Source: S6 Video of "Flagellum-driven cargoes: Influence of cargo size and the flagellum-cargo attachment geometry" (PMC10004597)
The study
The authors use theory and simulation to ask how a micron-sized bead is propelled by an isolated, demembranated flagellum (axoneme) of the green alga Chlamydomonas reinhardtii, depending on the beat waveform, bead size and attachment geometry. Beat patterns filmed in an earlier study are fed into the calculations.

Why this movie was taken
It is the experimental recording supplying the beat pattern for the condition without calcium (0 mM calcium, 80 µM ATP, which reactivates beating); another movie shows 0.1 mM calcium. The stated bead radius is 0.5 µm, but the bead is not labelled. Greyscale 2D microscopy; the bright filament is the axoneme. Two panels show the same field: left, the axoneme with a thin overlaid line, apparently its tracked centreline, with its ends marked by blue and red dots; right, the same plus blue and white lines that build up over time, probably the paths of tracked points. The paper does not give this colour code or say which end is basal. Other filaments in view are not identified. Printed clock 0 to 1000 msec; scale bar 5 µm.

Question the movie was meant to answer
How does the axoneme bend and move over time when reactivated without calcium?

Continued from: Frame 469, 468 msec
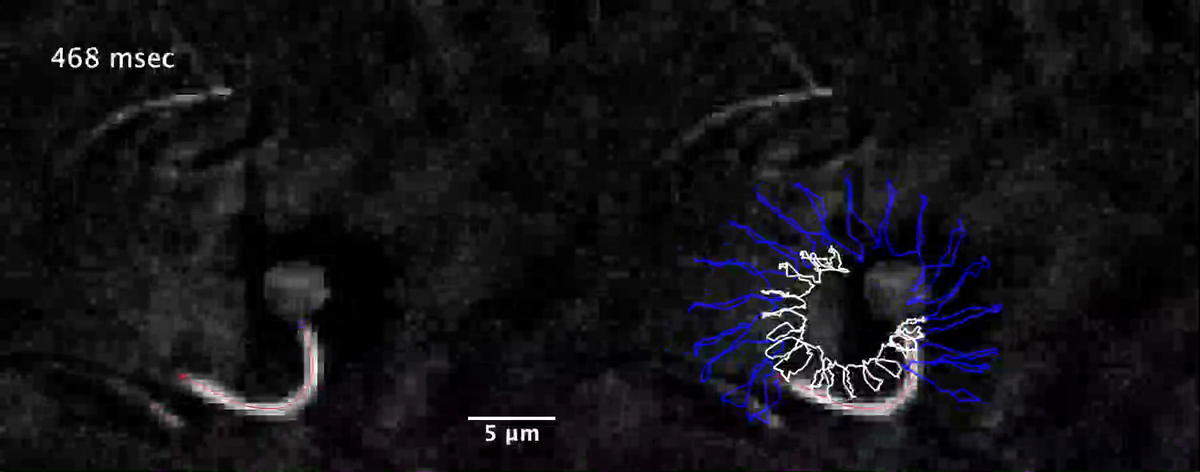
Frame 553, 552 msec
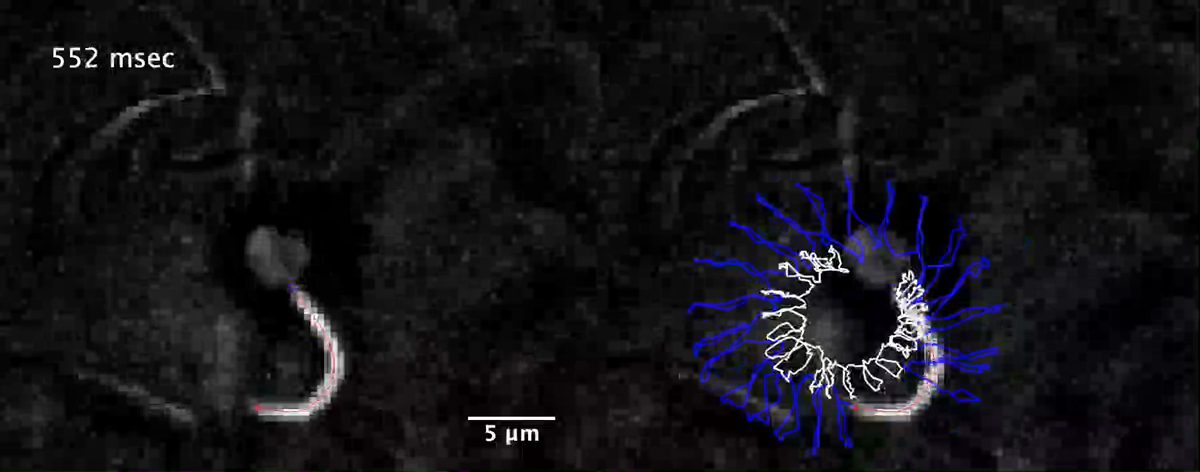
The axoneme beats about three more times and carries the round body with it, which strengthens the case that this is an attached cargo towed ahead of the shaft. Its circled end and the body both advance roughly 2 µm together, about 0.7 µm per beat, and stay in contact whether the axoneme is hooked (468, 496, 524, 552 msec) or open (482, 510, 538). The body looks two-lobed at 538 and 552 and spans 3–4 µm, so it may be a defocused bead or a small cluster.

The open shapes turn about 15° and then 10°, bringing the total near 300°, and the circled end's inner ring is almost closed. Because the starred end meets the neighbouring filament at 482 and then clears it without turning regaining speed, contact is unlikely to explain the weaker steering. Waveform variation or cargo drag remain possible.

Beats take roughly 25–28 msec; the bend sits nearer the starred end at 552 than at 468, favouring slightly under 28. The dyneins therefore show no slowing.

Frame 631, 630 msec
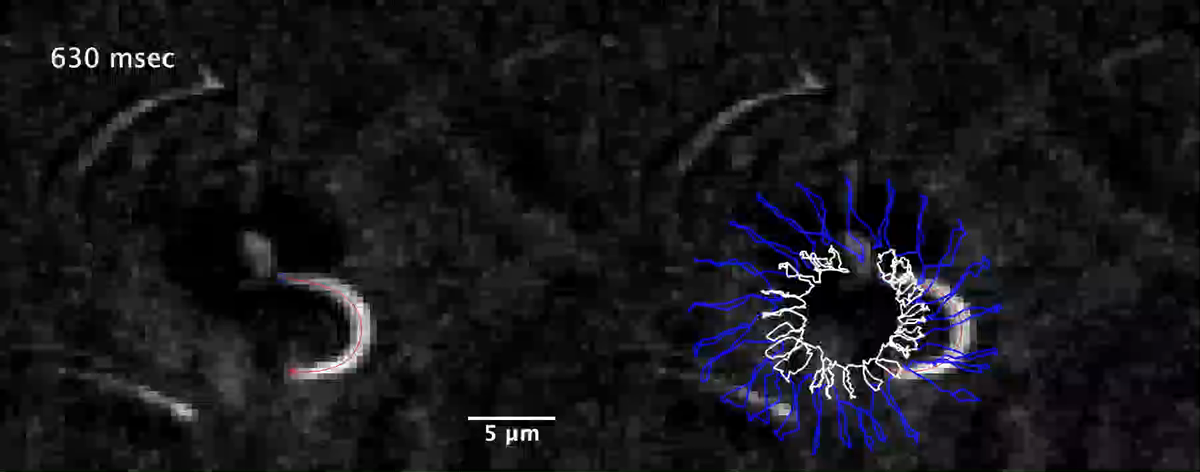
The axoneme keeps its beat but turns and advances less per stroke. Hooks at 552, 578, 604 and 630 msec give 26 msec per beat (38 Hz), and it opens into a shallow arc between them with the concave side unchanged, so its dyneins still cycle steadily on 80 µM ATP. Turning is only about 8–11° per beat here, and the circled end moves forward about 0.5 µm per beat, half its pace on the first half circle.

The total is therefore about 330°, and a full turn will take longer than 0.65 s. Beat frequency has not fallen and the average curvature is as strong as before, so neither motor timing nor the standing bend explains the change. The travelling wave is shallower until about 600, which probably does; the filament also appears about 1.5 µm shorter than at first, so it may be tilted out of the plane, with drag from the towed body or a nearby surface as possible causes.

That body stays beside the circled end, but its second lobe fades by 604, shrinking its width from about 3.5 to under 2 µm. Refocusing, rotation or background subtraction could explain this, so the cluster idea is weaker.

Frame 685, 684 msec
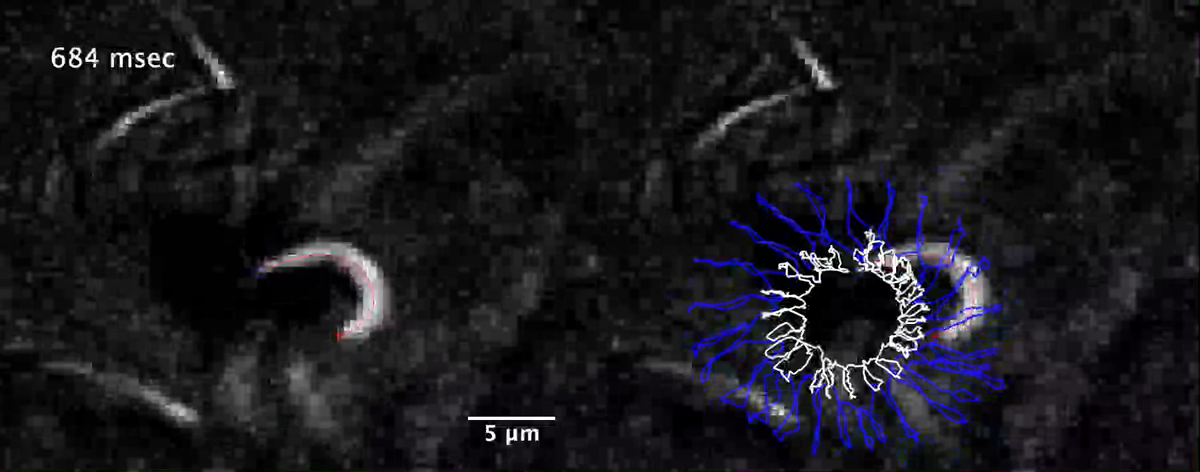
The axoneme regains its steering over two beats and just about completes its first full circle. Hooks at 630, 656 and 684 msec give 26–28 msec per beat (36–38 Hz). Each new bend rises near the circled end (648, 676), while the old one finishes near the starred end (640, 666). The two open shapes differ by 15–20°, up to twice the recent step, and the circled end advances about 0.7 µm per beat. The travelling wave has deepened again while the average curvature has not changed, which fits wave size setting the turning rate. The weak spell was therefore temporary, which argues against lasting motor fatigue. The starred end's newest strokes now appear to lie among its earliest and the inner ring is nearly closed, putting a turn near 0.68 s.

The towed body fades from 656 and is practically gone by 684. The dark halo that has always surrounded the circled end remains at the same size and still moves with it, however, so the body has most likely gone out of focus and not come off. Cargo release is not needed to explain the faster turning.

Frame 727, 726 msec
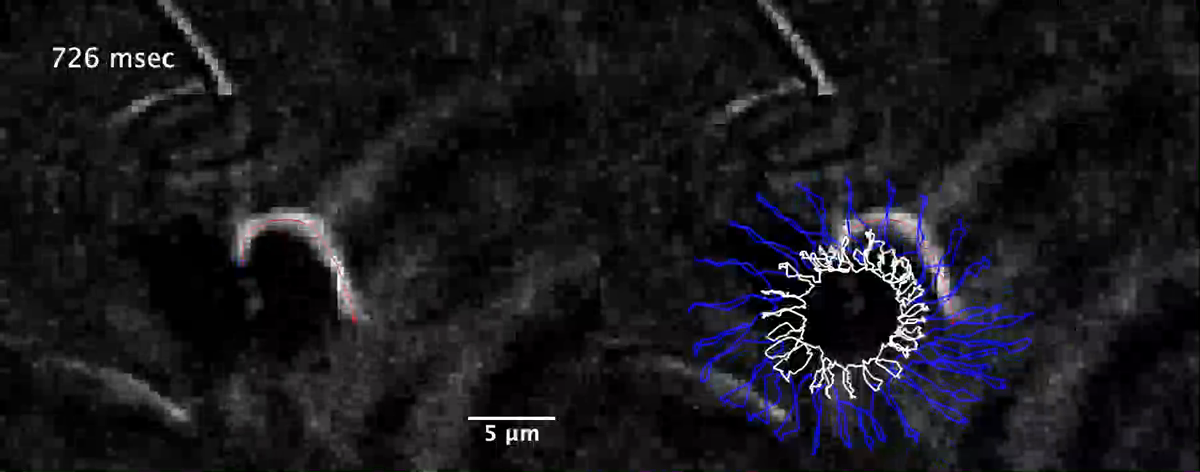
The axoneme beats a little faster and starts retracing its orbit. Bends still run from the circled to the starred end: one leaves at 692 msec, the next is mid-shaft by 704 and near the starred end by 712, and another has curled the circled half tightly by 726. Near-straight shapes at 698 and 720, with allowance for phase in the hooks, give about 24 msec per beat (roughly 42 Hz). That is within earlier variation, but argues again that ATP is not running out.

The open shapes turn about 15° while the circled end advances about 1 µm, so steering is at its usual strength. The inner ring is now closed, but the starred end's newest strokes reach about 2 µm beyond its first ones. The orbit's centre or width has therefore shifted, as small beat-to-beat differences in the wave would produce.

A faint spot shows about 1 µm from the circled end at 726, within the dark halo that still travels with that end. It is probably the towed body, largely out of focus, so the cargo has most likely stayed attached.

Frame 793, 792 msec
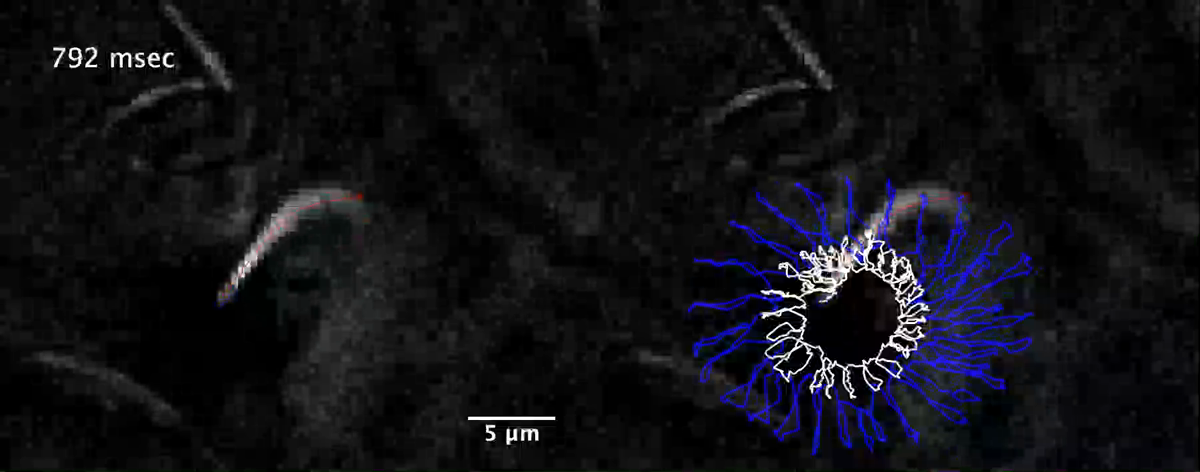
The axoneme continues into a second lap with the same beat, and its steering holds at the usual amount. Similar hooks, with the bend in the circled half, at 726 and 780 msec span two beats and give about 26–27 msec each (37–38 Hz). A new bend appears near the circled end at 748, is mid-shaft by 760 and has shallowed into the starred half by 770. The dyneins therefore still pass sliding along in the same direction on this ATP.

Those hooks differ by roughly 30°, or 15° per beat, and the circled end advances about 0.8 µm per beat. The second lap does not retrace the first: both ends are displaced about 2 µm to the same side, so the starred end's strokes reach farther out there while the circled end cuts inside its first ring. Because drag-dominated motion has no inertia, small differences in the beat can shift the orbit this way.

No bright body shows ahead of the circled end here, but the dark halo swings with it at every phase and no such halo surrounds the starred end. The load is therefore probably still attached, out of focus.

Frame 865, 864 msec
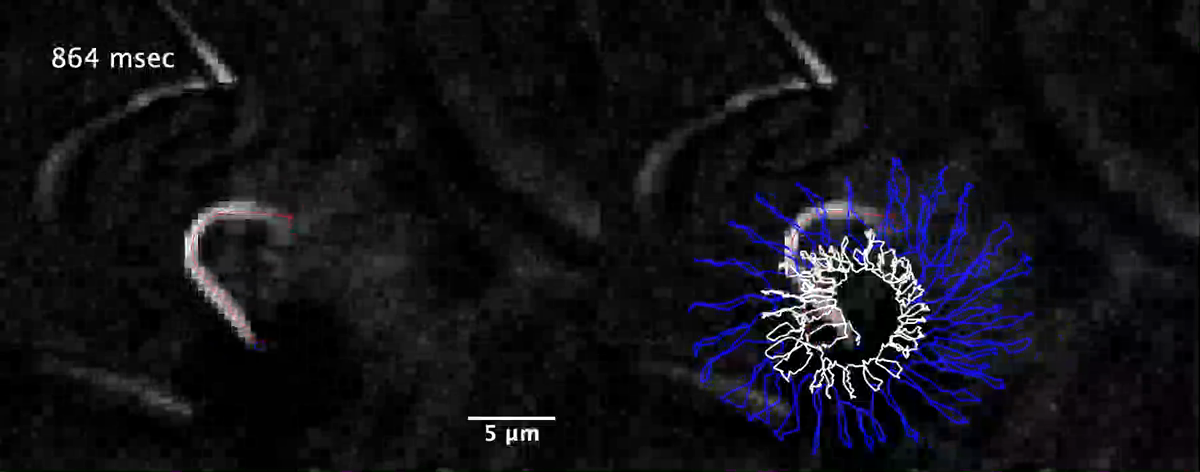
The axoneme makes almost three more beats, steering at full strength on its second lap while its orbit stays displaced. The hooks at 792, 816, 840 and 864 msec catch the bend progressively earlier, from near the starred end back to mid-shaft, so each beat lasts slightly more than 24 msec, about 26–27 (roughly 38 Hz). New bends still rise near the circled end (804, 828), and at 828 the starred half flares into a weak reverse curve. There the wave briefly exceeds the standing curvature that dynein bias maintains.

Allowing for phase, the filament turns about 15–20° per beat in the usual sense, and the circled end advances about 1.1 µm, back to the pace of the first few hundred milliseconds. Its strokes now cut roughly 2 µm inside the first ring, while the starred end reaches about 2 µm beyond its first-lap strokes. Both displacements point to the same side, so a shifted orbit centre is likelier than a changed width.

The towed body flickers back ahead of the circled end at 832 and 856, when that end is strongly curled, and vanishes between. That supports a retained load whose focus changes with the beat, and the recovered advance goes with the deeper wave.

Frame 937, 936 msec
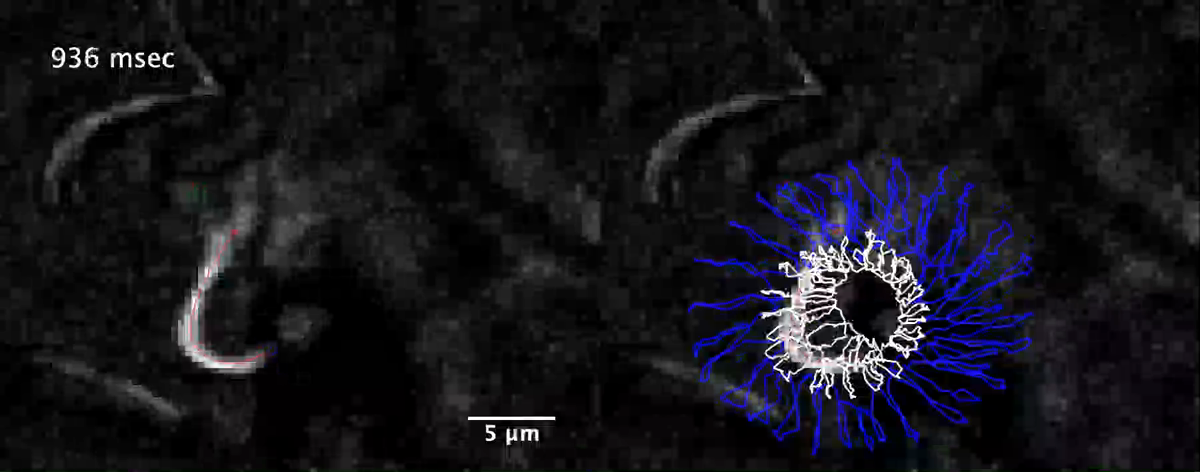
The axoneme makes almost three more beats with full steering, and it is still towing its load. Hooks at 864, 888, 912 and 936 msec catch the bend progressively earlier: it lies in the starred half at first and about 4 µm from the circled end at 936, with the starred half nearly straight. Beats therefore last about 26–27 msec (37–38 Hz), still with no sign that the dyneins are running short of ATP. The open shapes at 876, 900 and 924 each turn about 18–20° in the usual sense, and the circled end advances about 1 µm per beat.

The body shows just ahead of the circled end at 884 and 912, and by 936 it is a round patch about 2.5 µm across. It appears when that end is curled and fades in the open shapes, always inside the dark halo that moves with the end. That fits an attached bead rocking in and out of focus with each beat; a drifting particle would not keep this position and timing.

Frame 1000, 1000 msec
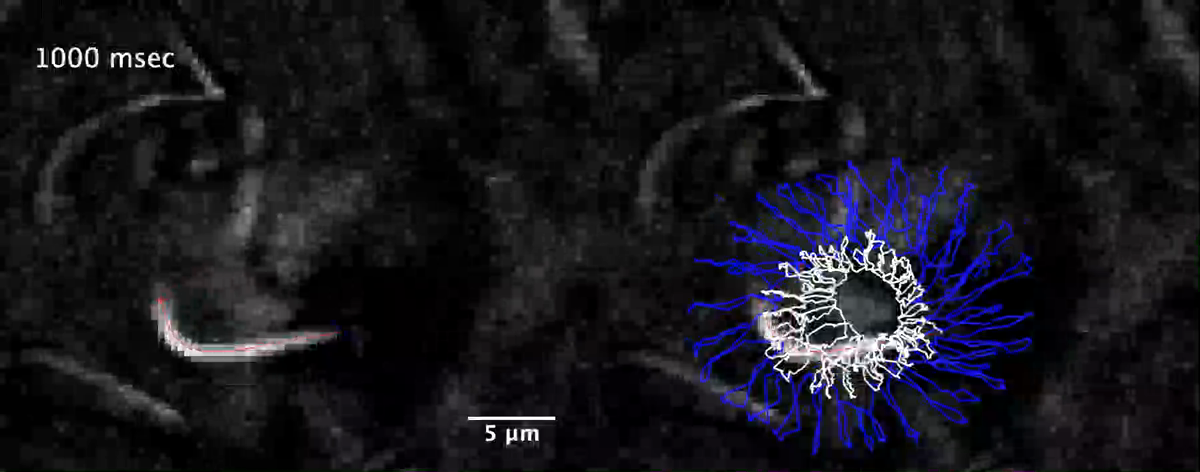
The axoneme ends the recording as it began, sending one bend per beat from its circled half to its starred half. Similar hooks at 936 and 988 msec span two beats and give 26 msec per beat (38 Hz). The bend moves from the circled half at 988 into the starred half by 1000. Between the hooks the filament turns nearly 20° per beat and the circled end advances about 1.1–1.3 µm per beat, so neither motors nor steering have flagged.

The round body shows ahead of the circled end at 936, 968 and 988, when the bend is in the circled half or mid-shaft, but not in the open shapes. It also shifts almost 2 µm with that end, inside the same moving dark halo, so it is very probably a retained load seen intermittently as its focus changes.

Over one second, the calcium-free axoneme made roughly 38 beats and a little over one and a half turns, almost always concave to the same side. This fits dynein-driven waves riding on a standing curvature of about 0.17 rad/µm.

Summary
The axoneme is a membrane-free motor: its dyneins use ATP to slide doublet microtubules, and structural constraints turn sliding into bending. From 0 to 1000 msec it kept beating on 80 µM ATP without calcium, about 38 times, with beats lasting 24–30 msec. In each beat a principal bend arose near the circled end and faded near the starred end as the next formed. The most bent point moved at roughly 0.5 µm/msec and the curvature wave at about 0.6, a wavelength of some 16–17 µm, longer than the 12 µm shaft. The shaft alternated between hook and open arc, almost always concave to the same side (average curvature about 0.17 rad/µm), which fits a wave riding on standing curvature.

It swam with the circled end, the probable base, leading around a tight orbit. It had turned roughly 115° by 224 msec, just past half a circle by 372, a full circle near 684 and a little over one and a half by 1000. Turning and advance weakened between about 390 and 600, then recovered, and the second lap was displaced about 2 µm from the first. The circled end very probably carried a load throughout: a dark halo moved with it from first to last, and a round body brightened inside it around 336–655 and again, beat by beat, after 830. The dyneins showed no lasting slowdown.

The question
The movie answers the question clearly for this one filament in two dimensions. Without calcium, the axoneme beats asymmetrically at about 38 Hz and circles instead of swimming straight. Bend travel shows best at 92–114, 224–236 and 360–372 msec. Nearly straight shapes (138, 188), with only weak reversal (196, 828), show the wave roughly cancelling the standing curvature. The frames at 0, 224, 372, 684 and 1000 show the turning, and the accumulated tracks its fanned strokes.

Base-to-tip direction remains inferred because neither end is labelled, though the basal end leads in other isolated axonemes (PMC4924999). Out-of-plane motion and the load's drag are unresolved. In the 0.1 mM calcium recording a shorter axoneme towing a similar body bends to both sides, with average curvature near zero, and turns under 90° in 1.3 s. That fits calcium removing the standing curvature, but it is one filament against another.

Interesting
1. Steering varied without the beat slowing: turning fell from about 17° to about 11° per beat at 390–600 msec while frequency stayed near 38 Hz. Average curvature held steady, but the travelling wave became about a fifth shallower and the filament looked up to 1.5 µm shorter. A damped wave, or a shaft tilted out of the plane, could explain both. I am sure of the drop, moderately sure that wave size accompanies it, unsure why. Three-dimensional imaging would separate tilt from a real change of beat.

2. The second lap shifted by about 2 µm, both ends to the same side. Advance on that lap (0.8–1.3 µm per beat) is no faster than in the first 350 msec (about 1.1), so cargo loss is not needed; the shift may have built up during the weak spell. I am sure of the shift, unsure of its cause. Repeat with labelled beads and bead-free controls.

3. A neighbouring filament bends rhythmically, about every 24–26 msec where it is clearest after 700 msec, while one end stays near a junction with another filament. It is very probably a second active axoneme, pinned or joined to a partner at the base; the pairing is a guess. Basal-body labelling and dynein inhibition would test these.

